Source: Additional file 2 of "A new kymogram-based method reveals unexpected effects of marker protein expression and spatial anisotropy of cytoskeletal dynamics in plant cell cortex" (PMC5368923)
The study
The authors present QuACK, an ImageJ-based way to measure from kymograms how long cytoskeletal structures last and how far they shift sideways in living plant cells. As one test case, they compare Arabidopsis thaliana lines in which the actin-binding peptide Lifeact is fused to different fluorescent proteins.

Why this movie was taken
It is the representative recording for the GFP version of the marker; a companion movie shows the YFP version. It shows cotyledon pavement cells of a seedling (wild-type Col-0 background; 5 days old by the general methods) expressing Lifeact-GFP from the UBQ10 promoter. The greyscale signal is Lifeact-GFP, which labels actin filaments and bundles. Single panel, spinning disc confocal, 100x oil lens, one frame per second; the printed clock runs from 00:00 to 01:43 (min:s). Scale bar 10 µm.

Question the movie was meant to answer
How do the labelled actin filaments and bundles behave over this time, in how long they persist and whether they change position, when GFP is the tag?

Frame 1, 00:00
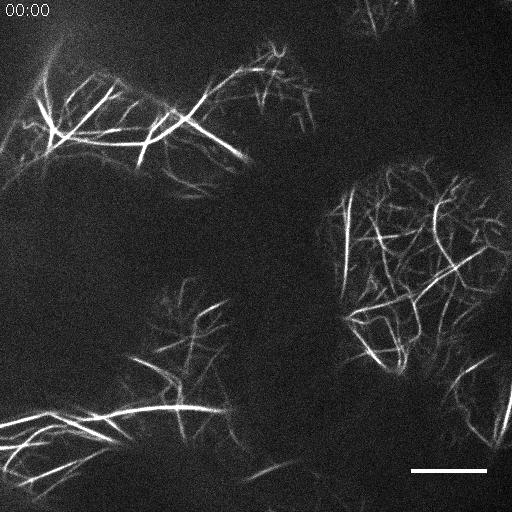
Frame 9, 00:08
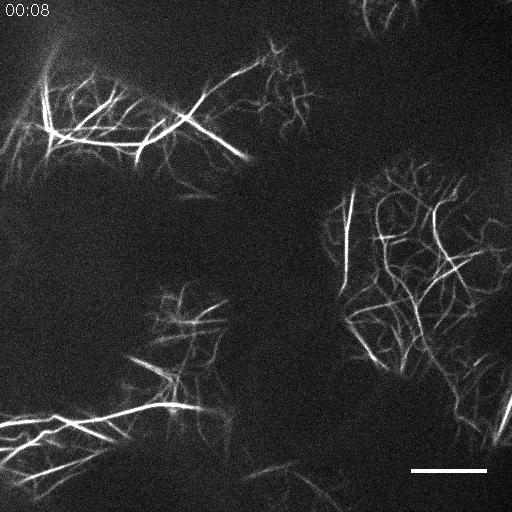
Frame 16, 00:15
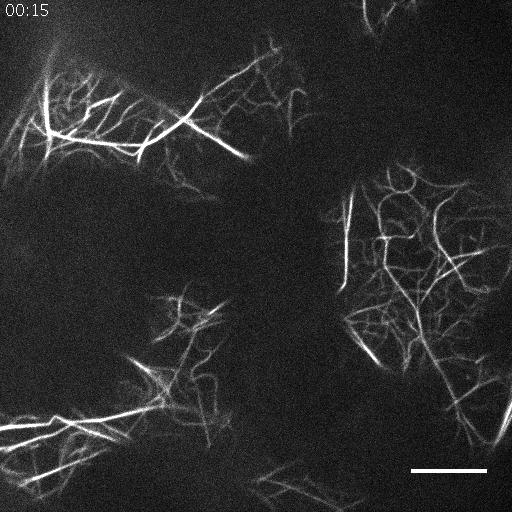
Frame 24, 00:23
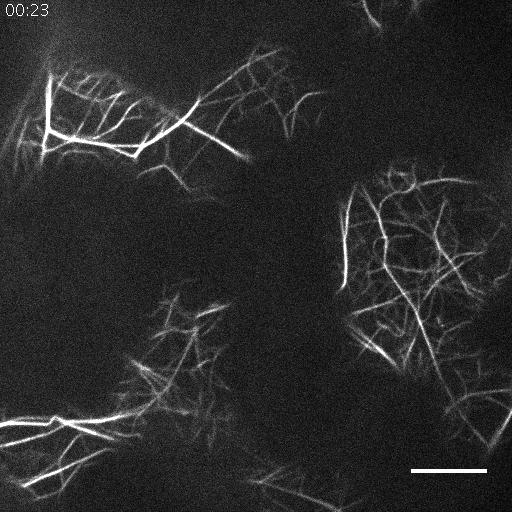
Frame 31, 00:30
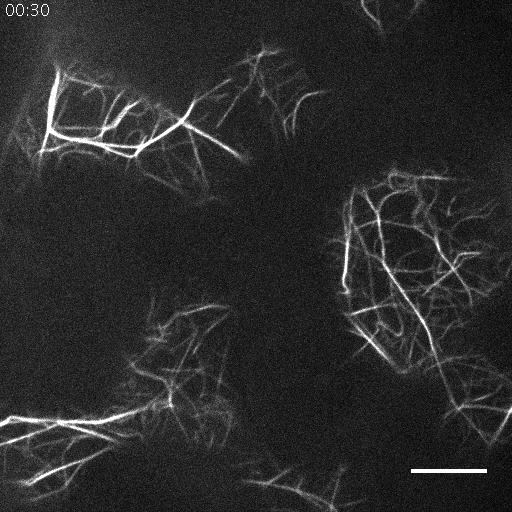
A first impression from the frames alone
Successive thin strands end at one fixed spot while the strands themselves are replaced. Seen: the far end of the bent strand (00:00-00:23), the arc (about 00:26), the converging fan (about 00:32-00:38) and the single straight strand (from about 00:41) all lie at nearly the same place. A short faint dash often marks it, and by eye it moves no more than about 1-2 µm for roughly 50-60 s, while the upper ends change partners and the paths change completely. The notes describe each strand but not the shared endpoint. Inference: this may be a focal cortical site that captures, anchors or nucleates actin, for example a membrane-ER contact, a small organelle or a nucleation site, so the site would outlive its filaments. Alternative: strands leave the focal plane over the same cell edge.

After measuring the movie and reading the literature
Actin strand ends gather, but not fixed
In one plant cell, three of four successive thin actin strands touch the same faint fibre at the edge of the visible area over about 50 seconds, but their ends are spread over almost 5 micrometres, so there is no single fixed spot.

The decisive test, a z-stack with a marker for membrane contacts or formins, does not exist for this movie, so the cause stays untested. What follows concerns one site in one cell.

Thin actin strands hang below the thick framework of the upper-left pavement cell and are replaced in turn. About four finish in the same area in the first 80 s. By eye three of the four touch a faint mark, one (the bend that becomes an arc) stops short with a gap, and one of the three later slides away.

The mark is real and its right part is steady to about 0.4 µm for 55 s before fading. But it is not a spot: it starts as a fibre about 5.5 µm long along the lower rim and then loses its left half. Strand ends are not held at one point either. Fourteen hand readings span 4.8 by 2.7 µm, and the straight strand moves about 1.6 µm in 18 s. Among 544 edge positions, endpoint occupancy is 0.91 at the stub, which includes the stub's own end, but 0.36 about 1.4 µm away, around an edge median of 0.60. So the first reader's 1-2 µm fixed endpoint is not confirmed, while the succession of strands is.

Why do ends gather? The visible patch narrows to a tip here, and the straight strand and a thick bundle elsewhere both dim and widen towards this margin. Ends at edges also dim more than interior ends in both movies. However, widening did not differ between edge and interior ends, and the bend and arc here do not widen before they stop. The fibre itself is sharp, and after it fades the lowest signal draws back by about 2 µm. These results speak against focus loss as the whole answer. I therefore give 60% to edge geometry plus an ordinary stable fibre, 25% to strands docking along that fibre, and 12% to a focal anchoring or nucleating site. Docking and overlap look alike in one section.

The paper does not mention this. Fig. 7 shows the field at 0 and 30 s without marking it, its text warns about out-of-focus arrivals and partial focus, and a 55 s fibre is ordinary beside Fig. 8. The nearest paper I opened is a review of formins as wall-linked actin anchors with little lateral mobility; nothing here identifies such an anchor.

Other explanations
1. Stable edge fibre acts as a docking or zippering track, about 25%. For: 3 of 4 strands touch it and the bent strand seems to merge with it; ends withdraw after it fades. Against: 1 of 4 stops short, 1 leaves; crossing in projection looks the same. 
2. Focal capture, anchoring or nucleation site (ER-plasma membrane contact, membrane formin), about 12%. For: stub steady to 0.4 µm; arc and bend end fairly sharply. Against: 4.8 µm spread, 1 of 4 misses, 1.6 µm slide, line-shaped mark, no growth seen to start there. No marker, so untested. 
3. Chance or noise, about 3%: the fibre is up to about 30 standard errors above background. No abrupt stage jump was seen; global shift estimates up to 3.6 px are confounded by moving actin.

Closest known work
Nearest opened: PMC3817587 (passages), a review stating that AtFH1 anchors cortical actin to the wall with restricted lateral mobility. Same: a laterally fixed anchor. Differs: no successive strands sharing one site. PMC6355705 (passages): NET3C/VAP27 contact sites, and some NET proteins form stationary membrane foci. Source PMC5368923 (opened): stable and mobile actin, no endpoint reuse. Not opened, abstracts only: PMC5441911 (NET3B), PMC3426786 (dynamic filaments versus stable bundles), PMC13280191 (cortical array model). Left as new: at most one unmarked example of 3 of 4 strands touching one edge fibre.

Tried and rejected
Lowest-skeleton-point track: x SD 1.98 µm because it jumps between fibre ends and strand tips. First edge-site run failed on a border artefact, repeated in a check. Row fits below y about 198 mix strand and fibre and were not used for tips. Widening as a general sign of leaving focus was rejected: it does not separate edge from interior ends. My first wording, that strands generally dim and widen here, held clearly only for the straight strand; fits of the bent strand and of the fan/straight strand at frames 38-39 are contaminated near the tip by the fibre. Searches gave no matching report of recurring plant actin endpoints, limited to open-access titles and abstracts.

